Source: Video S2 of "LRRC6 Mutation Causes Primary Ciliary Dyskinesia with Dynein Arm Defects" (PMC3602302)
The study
The authors examine members of two consanguineous families with an inherited airway disease, look for the gene involved, and test what LRRC6 does in human airway epithelial cells, using patients' nasal cells and cells in which the gene is silenced.

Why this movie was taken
It is the patient half of a pair; Video S1 shows nasal epithelial cells from a healthy person. Here the cells come from an affected person with the LRRC6 mutation (affected members are homozygous for a single amino-acid change, Asp146His). Nasal cells were collected by brushing the inferior turbinate; the caption does not say whether these were filmed fresh or after culture. Single panel, grey-scale, no fluorescent marker. The methods describe high-speed video of ciliated cells on an inverted microscope with a 20X phase contrast objective at 37°C. About 102 frames; frame rate, duration and scale are not given.

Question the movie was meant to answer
What motion, if any, do the cilia on these patient cells show, and how does it compare with healthy cells?

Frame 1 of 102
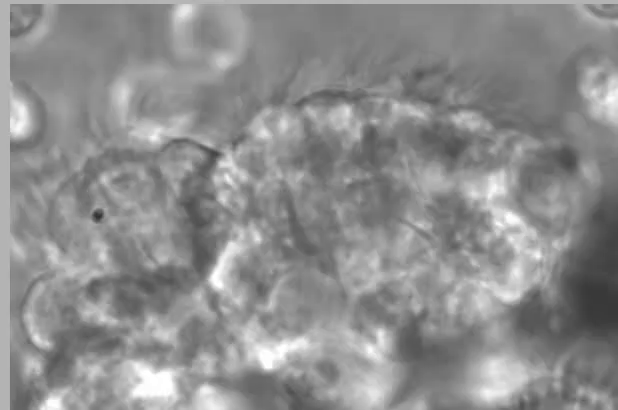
This clump of nasal epithelium, lifted off the turbinate by the brush, still carries cilia. A fringe of fine, hair-like projections stands on the outer, apical edge of the larger cell group, and a fainter fringe borders the smaller cluster beside it. Loose rounded cells, probably shed epithelial or blood cells, lie in the medium around them.

In healthy airway, each multiciliated cell bears a few hundred motile cilia. Dynein arms, fixed to the nine outer microtubule doublets of each axoneme, use ATP to slide the doublets past one another. Anchoring and linkers turn that sliding into bending, at roughly 10 Hz in healthy nasal brushings (PMC7545929), and coordinated strokes sweep mucus along. The arms are preassembled in the cytoplasm before being carried into the cilium. Other work places LRRC6 in that assembly step, so Asp146His could leave cilia that are built but lack motors.

The frame supports only the first half of that idea: these patient cells have grown cilia, so ciliogenesis has not failed outright. Mouse cells without Lrrc6 also build cilia, of normal number and length (PMC10273532); length cannot be judged here without a scale. The shafts lean at varied angles, but a still image cannot distinguish a frozen cilium from one caught mid-stroke. The following frames must show whether they bend.

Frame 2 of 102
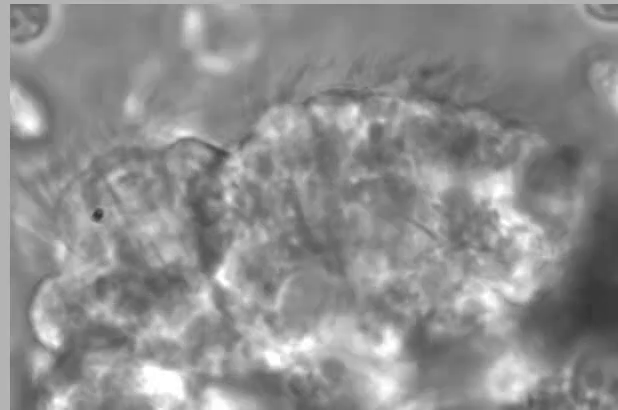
The cilia show no clear stroke over this interval. Along the larger group's apical edge, the tufts keep much the same lean, spacing and order, and the fringe moves with the cells beneath it. The whole clump jumps sideways between the two frames, by about a sixth of a tuft's visible length, and cell borders and shafts come into slightly different focus at the same moment. Nothing in that shift needs bending at the ciliary base.

If the dynein motors were driving normal beating, neighbouring cilia would probably be caught in different postures from one frame to the next. The retained pattern therefore leans toward passive, motor-poor shafts, as expected if Asp146His disrupts arm assembly. It is weak evidence, though: the frame interval is unknown, and two samples could land at similar phases of a beat or miss a small flicker.

The loose cells change position and outline in the same single step. So many unrelated objects changing at once suggests a gap or cut in the recording rather than ciliary flow.

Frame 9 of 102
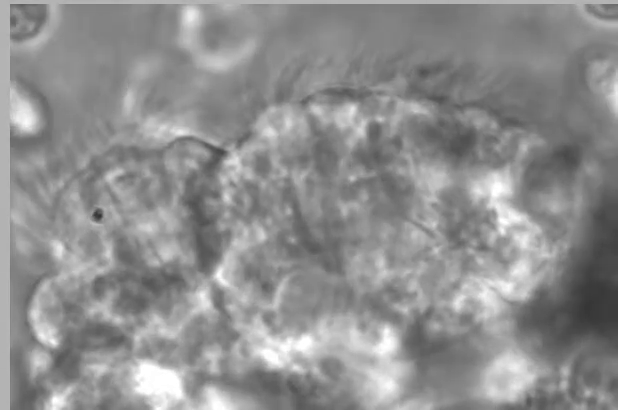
The cilia keep failing to beat. Through successive frames the larger group's tufts hold the same lean and order, with no stroke travelling along the apical edge, and the smaller cluster's fringe also keeps its posture, becoming only slightly clearer as the clump drifts and focus shifts. This weakens the earlier caveat about chance sampling: repeated samples would have to fall at the same phase for many neighbouring cilia. If the camera was fast enough for this stretch to cover only part of a beat, cilia in mid-stroke should still have moved gradually, although a pause or a very small flicker could escape detection.

The loose cells nearby shift little and are not swept along the ciliated edge, which fits absent propulsion but cannot prove it. Underneath, the axonemes are probably standing as passive rods because too few dynein arms are there to slide the doublets. Motility alone cannot distinguish missing arms from present but inactive ones; that needs electron microscopy or dynein staining.

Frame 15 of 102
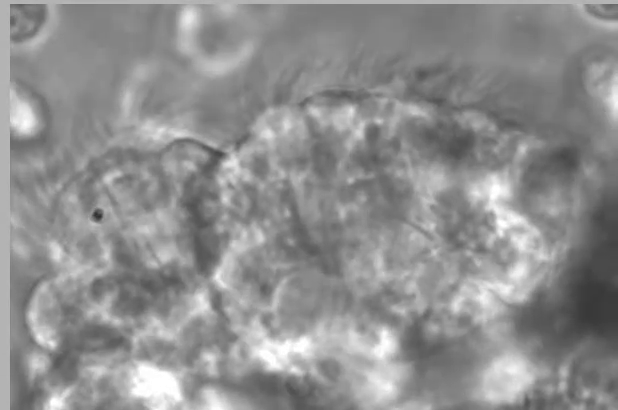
The cilia remain still even though the clump itself is jostled. Near the end of the interval the tissue hops away from its ciliated side, toward it and away again, each time by less than a tenth of a tuft's visible length. The tufts along the larger group's apical edge make every hop with the cells beneath them, keeping their lean and order, and no stroke appears in the smaller cluster's fringe.

In brushed clumps, beating cilia often rock or spin the tissue, so a to-and-fro movement deserves suspicion. Here, however, no tuft bends between hops, and the loose cells hop the same way in the same frames, though not all equally far. Vibration of the stage or medium explains that better than ciliary force.

Motor-poor axonemes remain the probable cause of the stillness, but dying or ATP-depleted cells would also stop beating. The cell outlines look intact, yet that does not prove viability.

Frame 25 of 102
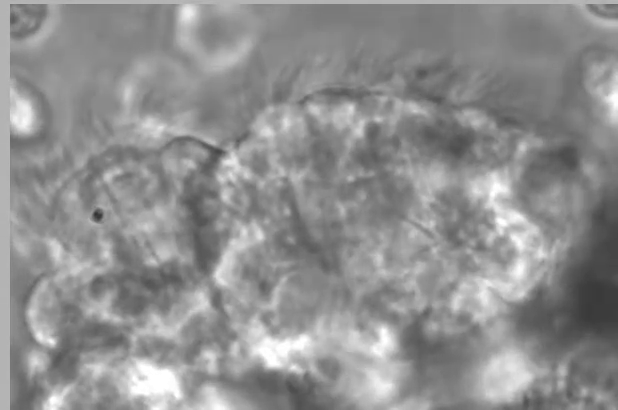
The cilia stay immobile in both cell groups: each tuft on the larger group's apical edge keeps its lean, and the smaller cluster's fringe shows no stroke or resolvable twitch. The clump still hops slightly to and fro, but the tufts ride with the cell bodies. A loose cell beside the smaller cluster gains a fuller rounded outline, which focus or slight drift would explain without ciliary flow.

The useful new point is how uniform the stillness is. No ciliated cell in view stands out as active, as expected if an inherited defect affects every cell, although poor viability across the whole clump could look the same. In other patients, LRRC6 defects are associated with loss of outer and inner dynein arms and immotile cilia, whereas defects confined to outer arms give cilia that are immotile in some patients and flicker in others (PMC11171568). Complete stillness therefore fits a defect in assembling both arm types but cannot prove it, and a flicker too small to resolve here remains possible.

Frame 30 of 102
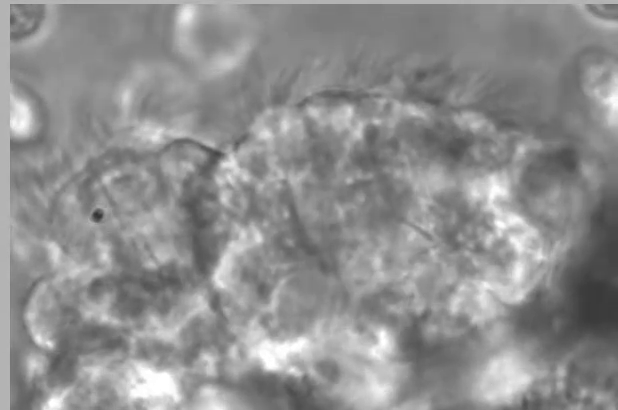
The cilia still do not beat, although the clump takes another small hop, back from its ciliated side and slightly sideways, as frame 30 arrives. The tufts on the larger group's apical edge make that hop with the cells beneath them, keeping their lean and spacing, and the smaller cluster's fringe holds its posture. Loose cells shift the same way, so vibration of the sample or medium is more likely than ciliary force.

The stillness also says something about cells that are out of focus. A cilium without working motors is still flexible, and strongly beating neighbours would probably make it sway through the fluid they move. No tuft sways relative to its own cell, so vigorous beating just above or below this plane is unlikely. This fits a loss of dynein-driven bending across the clump, probably from failed arm assembly, but it does not rule out poor viability or a twitch too small to resolve.

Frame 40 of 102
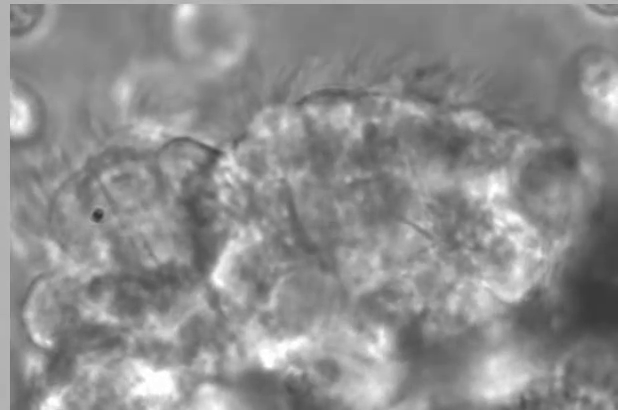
The cilia remain immotile: the tufts along the larger group's apical edge keep their lean and spacing, and the smaller cluster's fringe shows no stroke or recovery. What little changes lies within the cell bodies, where the dark border between neighbouring cells becomes slightly crisper, as a small focus drift would cause.

The shafts' differing leans now look like lasting resting postures rather than phases of a beat. In tracheal cells of mice lacking Lrrc6, the basal feet, which mark the direction of each cilium's stroke, point in all directions instead of sharing one (PMC10273532). Patient cilia that have never beaten may likewise be poorly aligned; whether that happened here is a guess, since brushing and viewing angle also affect lean.

Failed dynein-arm assembly remains probable, but stillness does not show which arms are missing; that needs electron microscopy or dynein staining.

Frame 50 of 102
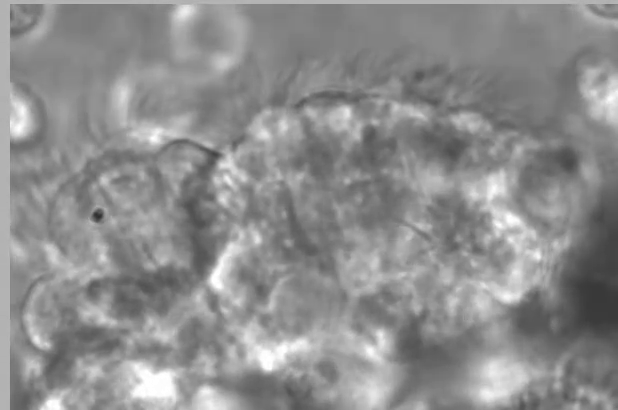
The cilia still do not beat. The tufts on the larger group's apical edge and the fringe on the smaller cluster keep their leans as the clump drifts slightly sideways with small to-and-fro hops. The rounded cell floating just above the clump hops in the same frames as the tissue, but farther, and also slides sideways past it. A cell suspended loosely in vibrating, slowly drifting medium would do that; since no neighbouring tuft bends, ciliary flow is not needed to explain it.

Half the recording has now passed without a stroke in any resolved tuft, making a brief pause between beats less likely, although the unknown frame rate still limits that argument. Axonemes lacking working dynein remain the probable cause. In the airway, such cilia could not propel mucus, leaving cough as the main means of clearance; that consequence is known from other dynein-arm defects, not shown here.

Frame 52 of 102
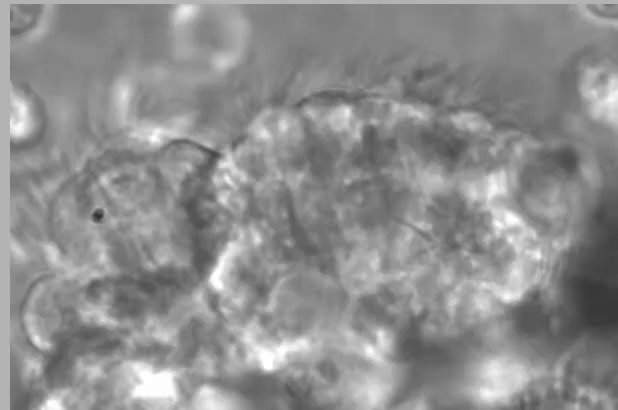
The cilia do not beat over these three consecutive frames. The clump hops toward its ciliated side and straight back, and each tuft on the larger group's apical edge makes the hop with its cell, without changing its lean; the smaller cluster's fringe does the same. A rounded cell floating clear of the cilia hops too, so vibration is the likely cause. The shafts look softer in the last frame, but the non-ciliated cell bodies soften with them, so this is an image-quality change and not the blur of cilia starting to move.

With no tuft changing its lean, there is no sign of dynein-driven doublet sliding being turned into a bend. Too few working arms, probably because Asp146His disrupts their assembly, remains the favoured explanation. So short a stretch adds little, however, and cannot separate a motor defect from poor viability or exclude a very small twitch.

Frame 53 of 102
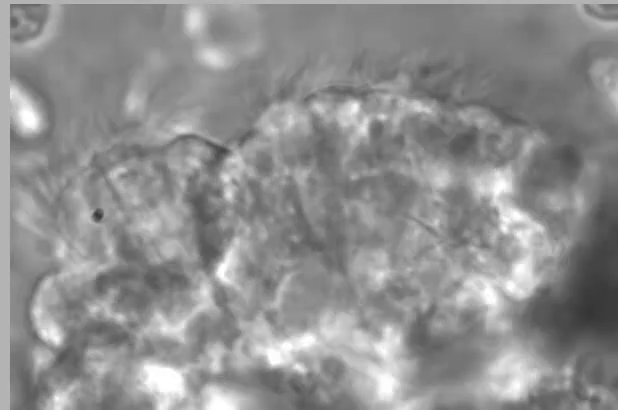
The cilia show no identifiable stroke, although the whole clump shifts and refocuses in one abrupt step. The cell junction, the larger group's apical border and the smaller cluster's rounded bleb all move the same way by a similar amount, about a fifth of a tuft's visible length, and the cilia travel with them. Shafts along the smaller cluster's outer edge look longer and clearer, so these cells do bear well-grown cilia. Because the focal plane changed, individual shafts cannot be matched closely enough to exclude a small bend.

The loose cells jump too, back to nearly the places and outlines they had just after the similar jump between frames 1 and 2. Neither ciliary force nor a moving stage would restore separate floating cells in one step. The clip has therefore probably started again, in which case later frames would add less independent evidence than their number suggests.

The dark granule stays put while the cells shift, so it is probably dirt in the optics and not part of the tissue. Cilia built but lacking effective dynein remain the probable explanation.

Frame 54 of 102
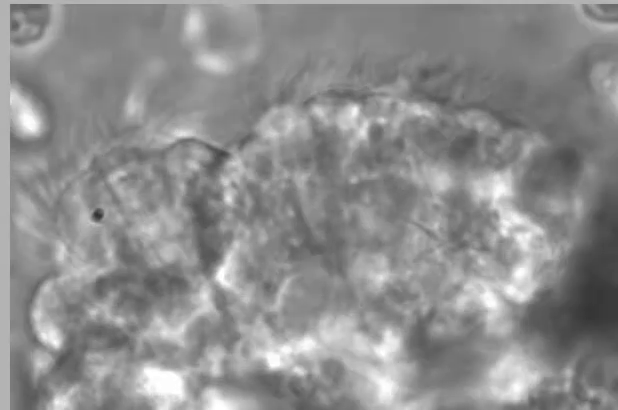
The cilia still show no stroke. The cells and their cilia settle together by a very small amount: the cell junction, the smaller cluster's apical border and its rounded bleb shift the same way, and the tufts ride along without changing lean. A loose cell above the clump also shifts the same way, so movement of the sample or stage explains this better than ciliary force. The dark granule again stays put while tissue slides past it, which strengthens the view that it is dirt in the optics.

Focus is now similar enough to match the shafts on the smaller cluster's outer edge with those in the previous frame. They keep their posture, with no resolvable bend, so the newly clear cilia appear as still as the larger group's. One short step cannot exclude a slow or tiny twitch. Cilia built without enough working dynein remain the probable explanation, with poor cell viability still untested.

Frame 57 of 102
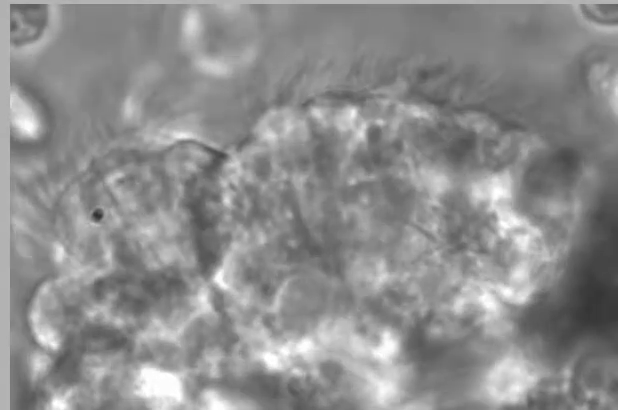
The cilia still do not beat, and the clump drifts sideways. The cell junction, the apical borders and the smaller cluster's rounded bleb move the same way frame by frame, with a hop back from the ciliated side in the last step, and the loose cells shift with them. Since those cells share the hop, this is movement of the sample or medium rather than tissue rocked by its own cilia. The tufts ride along without changing their lean.

The drift also gives a sense of scale. The frames resolve a shift of a few hundredths of a tuft's visible length, whereas the tip of a healthy airway cilium sweeps through a large part of its length in each stroke. A normal beat should therefore be obvious in the clearer tufts, leaving only a very small flicker able to hide. Axonemes with too few working dynein arms remain the probable cause, but the drift says nothing about which arms are missing or whether the cells are viable.

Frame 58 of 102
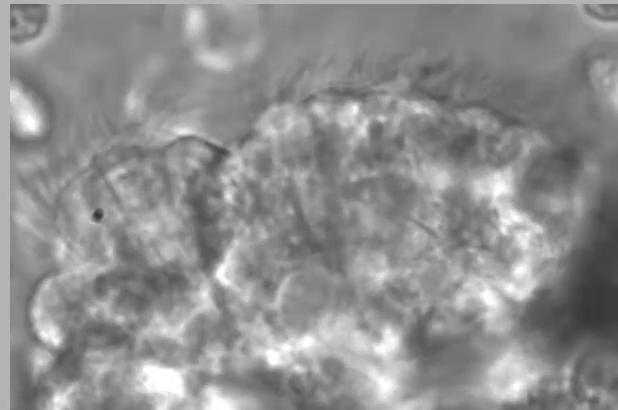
The cilia still do not beat. The whole clump hops toward its ciliated side, undoing the previous step, with the cell junction, apical borders and rounded bleb all moving together. The larger group's tufts keep their lean as they ride along, and the smaller cluster's shafts stay as clear as before, with no blur that a stroke would leave.

The rounded loose cell above the clump hops the same way but farther, as a cell suspended in shaken medium could. Working cilia would more probably carry free cells steadily past the tissue or make the clump turn against them; neither happens, so vibration of the sample or medium explains the step. Loose cells stuck to the glass would also resist a weak current, which limits this as a test of flow.

Axonemes with too little working dynein remain the probable cause, and this single step adds little to that case.

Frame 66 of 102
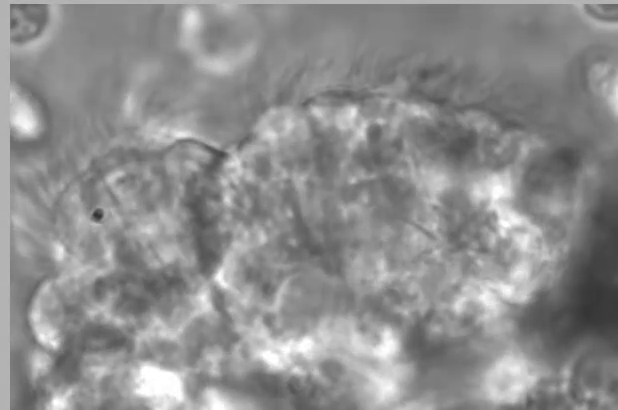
The cilia still do not beat; the clump only drifts slowly sideways and hops to and fro, ending slightly back from its ciliated side. The cell junction, the smaller cluster's rounded bleb and the loose cells shift in the same direction, so the sample or medium is moving. The larger group's tufts ride along with the same lean, and the smaller cluster's shafts show no stroke.

The shafts stay extended rather than collapsing onto the apical surface. In motile cilia generally, the microtubule doublets and the links between them provide stiffness even without motor force, so an axoneme lacking working dynein can stand upright. That fits failed arm assembly in cilia that were otherwise built, but inactive arms or ATP-depleted cells could look the same.

By now the position, focus and loose-cell outlines closely match those of frames 2–6, which strengthens the case that the clip has been replayed. If so, this stretch is not an independent test of immotility, although the small hops fall differently and suggest that not exactly the same moments were sampled.

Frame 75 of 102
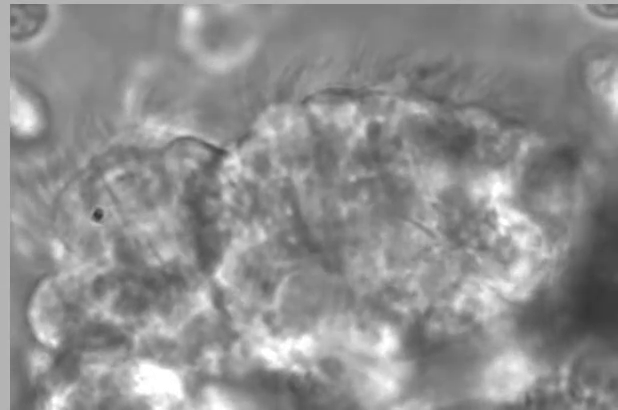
The cilia still do not beat. The tufts on the larger group's apical edge keep their lean and order, and the smaller cluster's shafts only soften slightly as focus drifts. The cell junction, apical borders and loose cells creep a very small distance toward the ciliated side together, so the sample or stage is moving. The strongest change falls in the cell bodies, well away from the cilia, where cell borders shift and sharpen slightly. In beating epithelium the ciliary fringe would normally change most, so this pattern again argues against dynein-driven bending.

The smaller cluster's rounded bleb keeps its size, and no cell visibly swells or breaks down. That gives no sign of rapid cell death, but over so short a stretch it cannot show that the cells still have ATP. Axonemes with too little working dynein, probably through failed arm assembly, remain the favoured explanation.

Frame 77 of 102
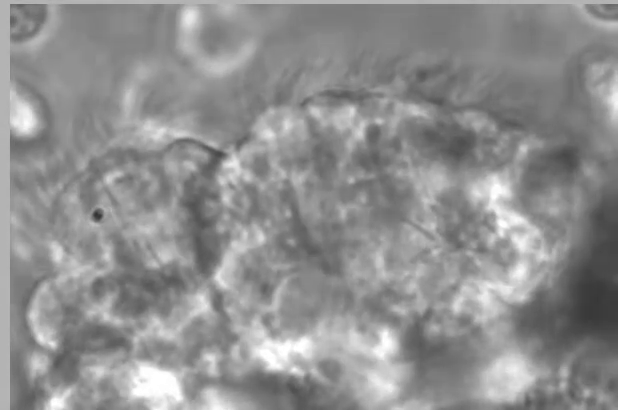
The cilia still do not beat. Over these three frames the tufts on the larger group's apical edge keep their lean and spacing, and the smaller cluster's fringe shows no stroke. The clump slips back slightly from its ciliated side, one more of the small to-and-fro shifts. Such reversals could look like rocking driven by cilia, but the cell junction and apical borders move together without turning and no tuft bends, so vibration of the sample or medium fits better.

Fine, straight dark lines over the smaller cluster's cell bodies keep their direction. They may be cilia seen against the tissue, or cell edges or folds. If they are cilia, their fixed posture would extend the stillness to cells facing the objective, not only those in profile. Axonemes with too little working dynein remain the probable cause, though these frames add little and leave viability untested.

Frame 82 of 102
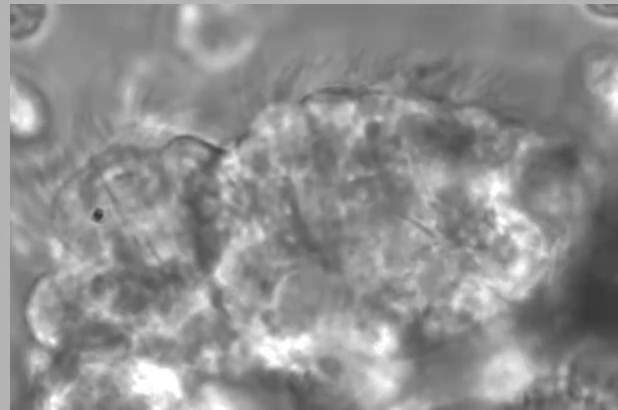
The cilia still do not beat. The larger group's tufts keep their lean and order, and the smaller cluster's fringe shows no stroke. The cell junction, both apical borders and the ring-shaped loose cell above hop to and fro in the same frames and end slightly nearer the ciliated side, again fitting vibration rather than ciliary force.

The fine lines over the smaller cluster keep their direction and travel with the cells around them. They run roughly toward that cluster's apical edge, as the lateral borders of columnar epithelial cells would, so cell borders or folds now seem at least as likely as cilia. Their stillness should therefore not count as extra evidence of immotility.

Failed dynein-arm assembly remains the probable cause of the passive shafts at the edge. These frames add little to that case and cannot test whether the arms are missing or the cells still have ATP.

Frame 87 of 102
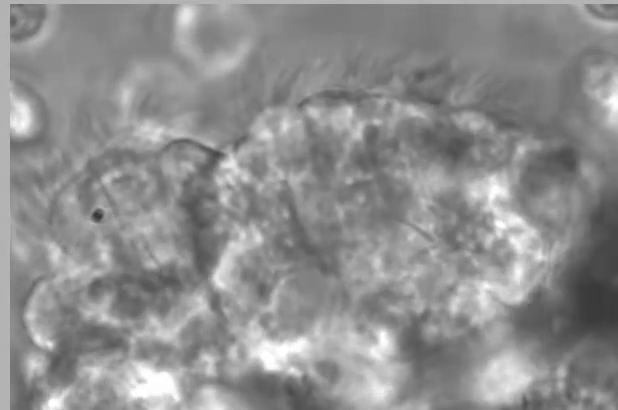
The cilia still do not beat. The larger group's tufts keep their lean and order along the apical edge, and no stroke appears in the smaller cluster's fringe. Both cell groups, their apical borders, the rounded bleb and the ring-shaped loose cell above hop to and fro together and end back from the ciliated side and a little sideways. The clump does not turn and no tuft bends, so movement of the sample or medium again fits better than ciliary force.

A loose cell just beyond the smaller cluster gradually gains a fuller, rounder outline while staying beside the fringe. Refocusing explains this better than swelling, because other cell borders change sharpness too. Working cilia would probably stir or carry away a free cell this close, but one stuck to the glass or tissue could also stay put.

Axonemes with too little working dynein remain the probable cause; cell viability is still untested.

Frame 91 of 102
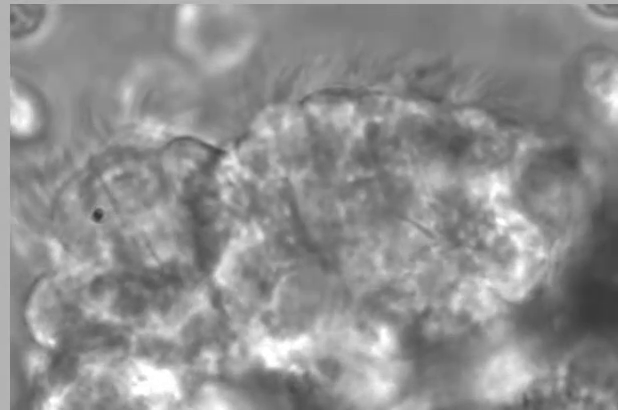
The cilia still do not beat. The larger group's tufts keep their lean and order, and the smaller cluster's fringe shows no stroke. The cell junction, the apical borders and the rounded bleb shift together, mainly toward the ciliated side and mostly in the last step, with no turning of the clump. Vibration of the sample or medium remains the better explanation. The loose cell just beyond the smaller cluster has stopped filling out and stays beside the fringe, which supports refocusing over swelling.

The cytoplasm is quiet too: texture and bright granules within the cell bodies keep their arrangement and show no vigorous jiggling. In swollen, dying cells, granules often dance as the cytoplasm thins, so their steadiness is a weak hint against that kind of death. It cannot show that the cells still have ATP. Axonemes with too little working dynein remain the probable cause, and these frames add little more.

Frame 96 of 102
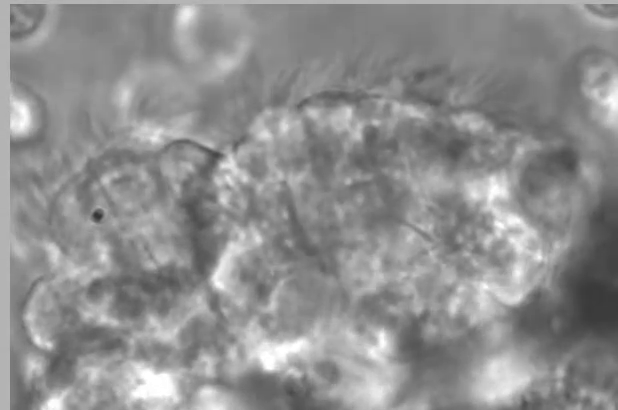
The cilia still do not beat. The larger group's tufts keep their lean and order, and the smaller cluster's fringe shows no stroke. The cell junction, apical borders and rounded bleb hop to and fro together and end back from the ciliated side and a little sideways, opposite to the previous shift, with the largest sideways step as frame 96 arrives. The clump does not turn, so movement of the sample or medium still fits better than ciliary force. Small changes of sharpness within the cell bodies do not spread to the fringe as movement.

The fixed postures alone cannot separate the two main explanations. Without dynein, the doublets have no motor to slide them. In ATP-starved cilia, dynein is present but can lock onto the neighbouring doublet in rigor, which also holds the shaft still. In other work, permeabilised cilia that keep their dynein can beat again when given ATP, whereas those lacking it cannot. That test would separate them here. Failed arm assembly remains the probable cause.

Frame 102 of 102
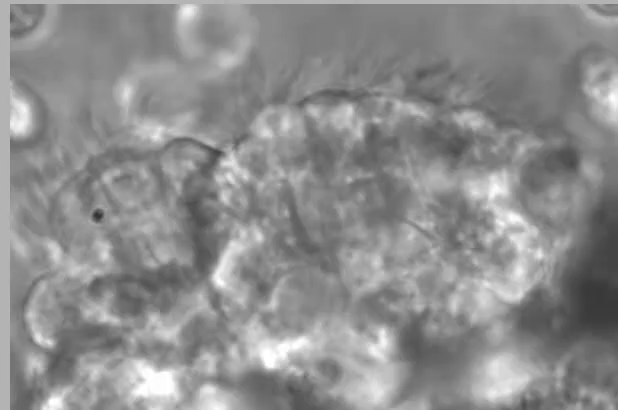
The cilia end the recording as they began, without a visible beat. The larger group's tufts keep their lean and order, and the smaller cluster's fringe shows no stroke. The cell junction and both apical borders end slightly nearer the ciliated side, the latest of the small to-and-fro shifts, without the clump turning. Movement of the sample or medium still explains that better than ciliary force.

Taken together, the frames show patient cells that can build cilia but show no resolvable bending. The tissue now looks most like it did around frame 42, so the second part of the file has probably replayed most of the first, and there are fewer independent observations than frames.

Too few working dynein arms, probably because Asp146His impairs their cytoplasmic assembly, remains the favoured cause. The movie cannot show that step or exclude poor viability. Dynein staining or electron microscopy would test for missing arms, and silencing LRRC6 in healthy airway cells would test whether its loss alone stops beating.

